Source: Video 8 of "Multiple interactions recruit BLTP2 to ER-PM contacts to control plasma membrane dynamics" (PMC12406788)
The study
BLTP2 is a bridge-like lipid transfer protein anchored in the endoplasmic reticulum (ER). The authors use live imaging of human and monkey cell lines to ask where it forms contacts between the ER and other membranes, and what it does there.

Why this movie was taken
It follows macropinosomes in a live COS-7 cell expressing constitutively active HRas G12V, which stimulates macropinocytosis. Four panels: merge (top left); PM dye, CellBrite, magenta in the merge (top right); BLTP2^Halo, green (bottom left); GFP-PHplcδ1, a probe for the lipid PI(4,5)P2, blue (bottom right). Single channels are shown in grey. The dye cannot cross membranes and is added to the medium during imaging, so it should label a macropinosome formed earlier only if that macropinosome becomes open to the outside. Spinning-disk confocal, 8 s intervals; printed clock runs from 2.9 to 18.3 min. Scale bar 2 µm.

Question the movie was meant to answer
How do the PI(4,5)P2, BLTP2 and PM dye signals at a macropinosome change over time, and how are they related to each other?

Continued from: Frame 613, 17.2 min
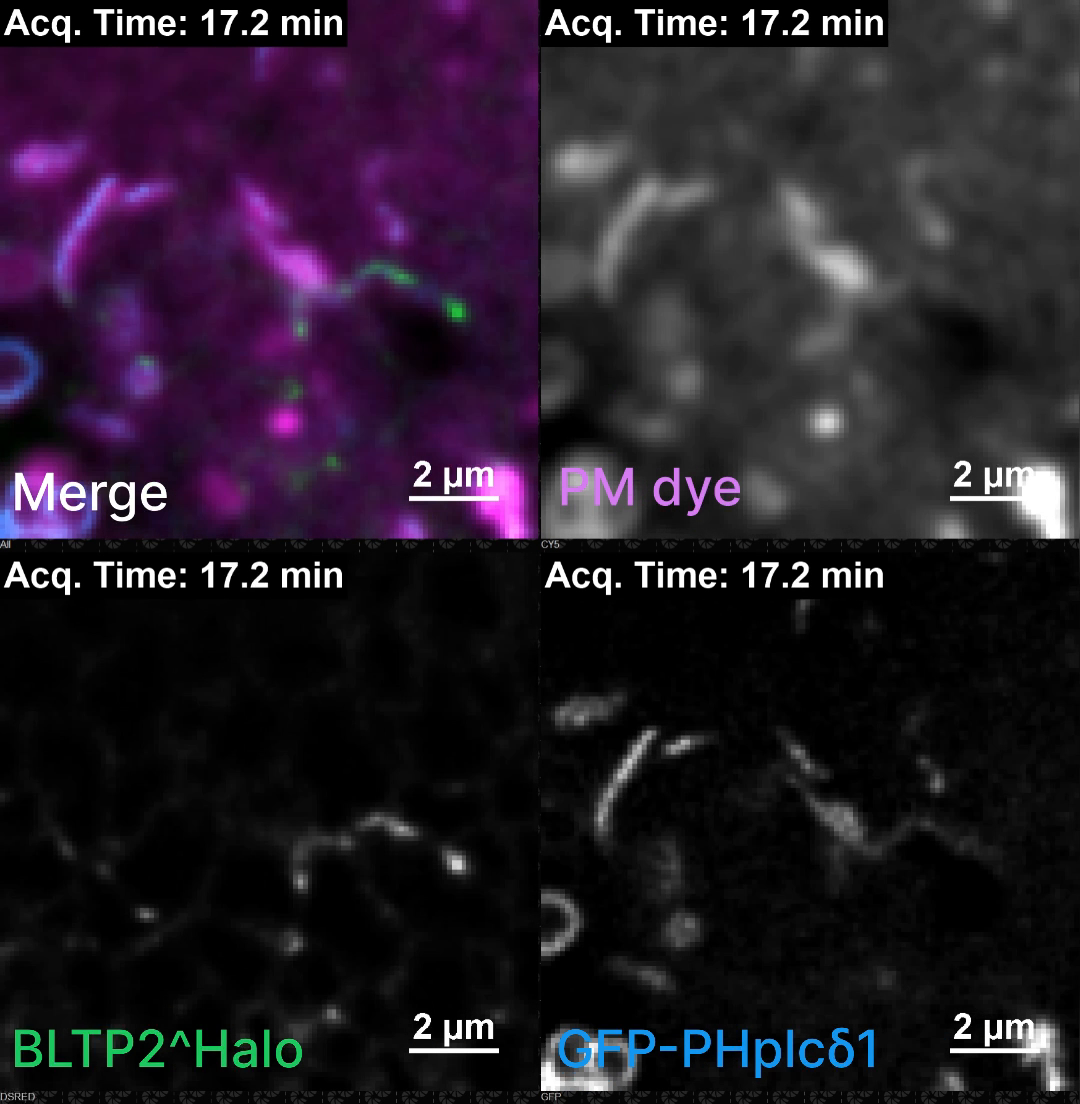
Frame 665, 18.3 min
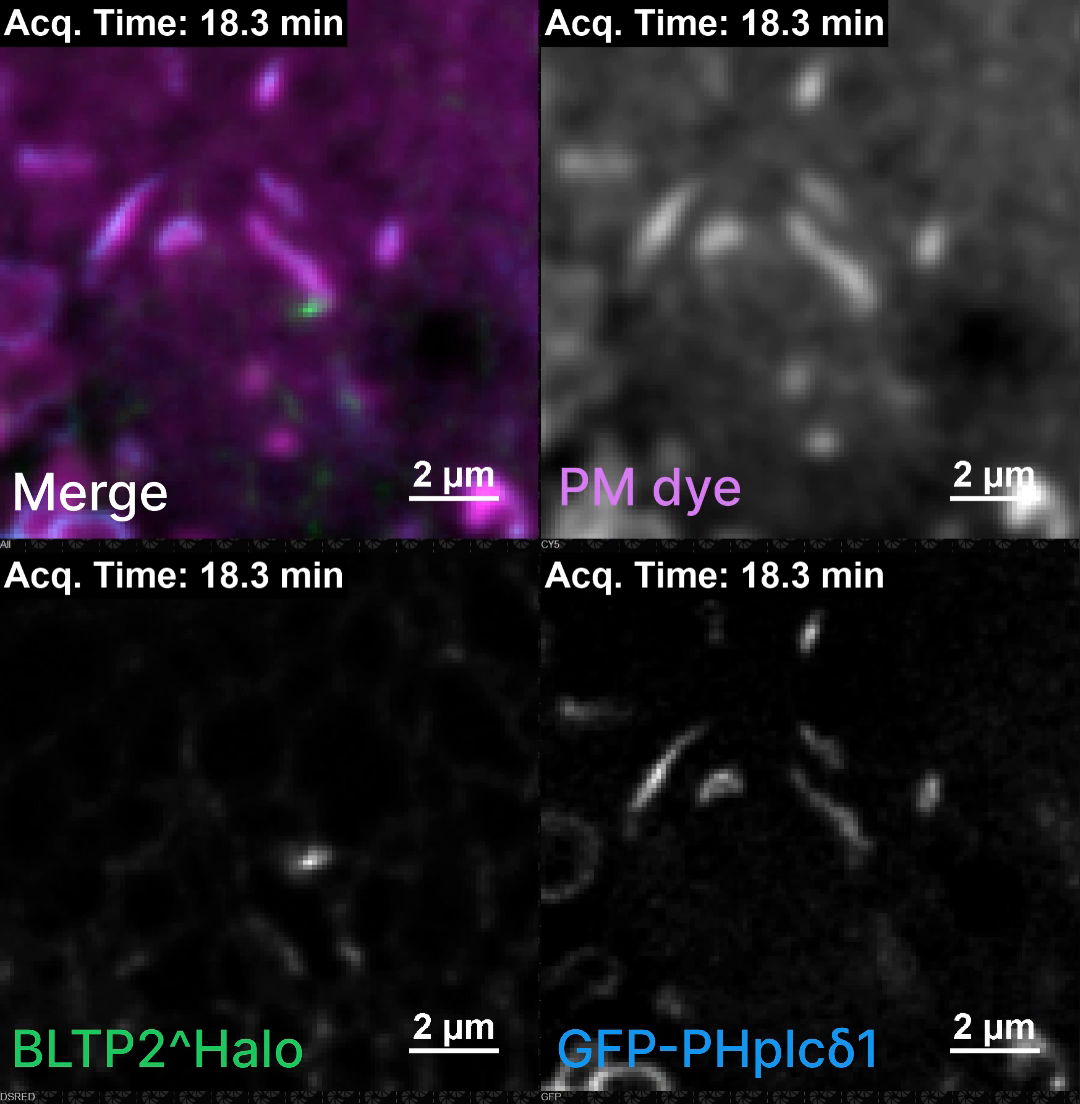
The macropinosome's remnant ends as narrow surface folds while its BLTP2 contacts gather at its base. By 17.6 min BLTP2 lines a short, nearly straight stretch of the long membrane. It then shortens toward the remnant, is brightest where they meet at 18.1 min, and leaves one bright punctum by 18.3 min. This supports a retracting tubule compacting its ER contacts, though detachment or focus change could contribute. At 18.0–18.1 min its far end appears to touch a dye- and PI(4,5)P2-positive patch, which is separate again at 18.3 min.

A second thin tubule, faint for PHplcδ1 and dye, extends from the same base by 17.5–17.6 min. By 18.0 min only a distal piece with BLTP2 puncta is visible, so it probably broke or tilted out of focus. BLTP2 again favours thin, PI(4,5)P2-poor tubules over the brighter folds.

The remnant resolves into two parallel folds that keep dye and PI(4,5)P2. Their PHplcδ1 dims only as much as membranes elsewhere, so this looks like bleaching or unfolding rather than selective lipid loss. By contrast, another neighbouring vacuole's PI(4,5)P2 rim fades between 17.3 and 18.0 min while weak dye remains on it.

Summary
In this COS-7 cell, active HRas drives macropinocytosis. The followed macropinosome already had a PI(4,5)P2-rich rim at 2.9 min, parted from neighbouring folds by about 5.8 min, and then behaved as a sealed, slack compartment. Once dye had labelled nearby surface membrane (6.8–9.4 min), the rim stayed dye-free. PI(4,5)P2 remained high until about 9.9 min, fell to about a third by 10.8 min, probably through phosphatase action, held there for about a minute, and was undetectable by 12.5 min. ER contacts containing BLTP2 formed on the rim from about 11.1 min, as patches rather than a uniform coat. PI(4,5)P2 returned at 12.9 min. Dye was faintly visible from about 13.0 min and strong by 13.5 min, so the compartment had probably fused with the plasma membrane, letting surface lipids and dye enter. BLTP2 on the rim roughly doubled over the same half minute. The compartment flattened, then its outline shrank from 13.5 min, becoming pleats by 15.0 min and narrow surface folds by 18.3 min. BLTP2 persisted after reopening as an arc, broke into puncta from about 14.8 min, and ended mostly as one punctum at the remnant's base. BLTP2 also marked thin tubules before and after this event.

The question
The movie answers partly. The order is clear at this one macropinosome: PI(4,5)P2 falls (9.9–12.5 min), BLTP2 patches appear at low PI(4,5)P2 (11.1–12.5 min), PI(4,5)P2 returns (12.9 min), dye follows (13.0–13.5 min), and BLTP2 strengthens alongside the dye. The 6.8 and 12.5 min frames show that dye exclusion is compatible with either high or absent PI(4,5)P2. The return of PI(4,5)P2, however, closely accompanies opening. BLTP2 does not simply follow PI(4,5)P2: it is scarce on the early PI(4,5)P2-rich rim and patchy before the lipid returns. Its largest rise nevertheless comes with opening, as in another movie of this paper, where BLTP2 built up after PI(4,5)P2 returned. Whether BLTP2 helps cause fusion is unresolved, as is the fusion neck.

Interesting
1. A macropinosome that excluded dye kept PI(4,5)P2 for at least 3 min, then lost it in two steps over about 2.5 min. In A431 cells the loss comes at once on closure (PMC2726762). Here it may await a phosphatase or Rab5, or a neck too narrow for dye may have closed only at about 9.9 min. I am confident of the timing, moderately sure of sealing, and unsure of the cause. Co-imaging OCRL, INPP5B and Rab5, with acute depletion, and a luminal tracer would test this.

2. Detectable PI(4,5)P2 returned shortly before dye. A narrow fusion neck may pass inner-leaflet lipid before much dye enters, or local synthesis may precede fusion. The order is only moderately certain, because the lag before faint dye is one frame and faint dye could be missed. Faster volumetric imaging with a luminal pH sensor, and PIP5K inhibition, could separate these.

3. BLTP2 favoured thin, PI(4,5)P2-poor tubules and gathered into puncta as they seemed to shorten. It may recognise curvature through an adaptor, perhaps a BAR-domain protein, or simply be concentrated by retraction. I am moderately sure of the preference and less sure of retraction, given possible focus changes. Adaptor depletion, a PI4P probe and lattice light-sheet imaging would test this.

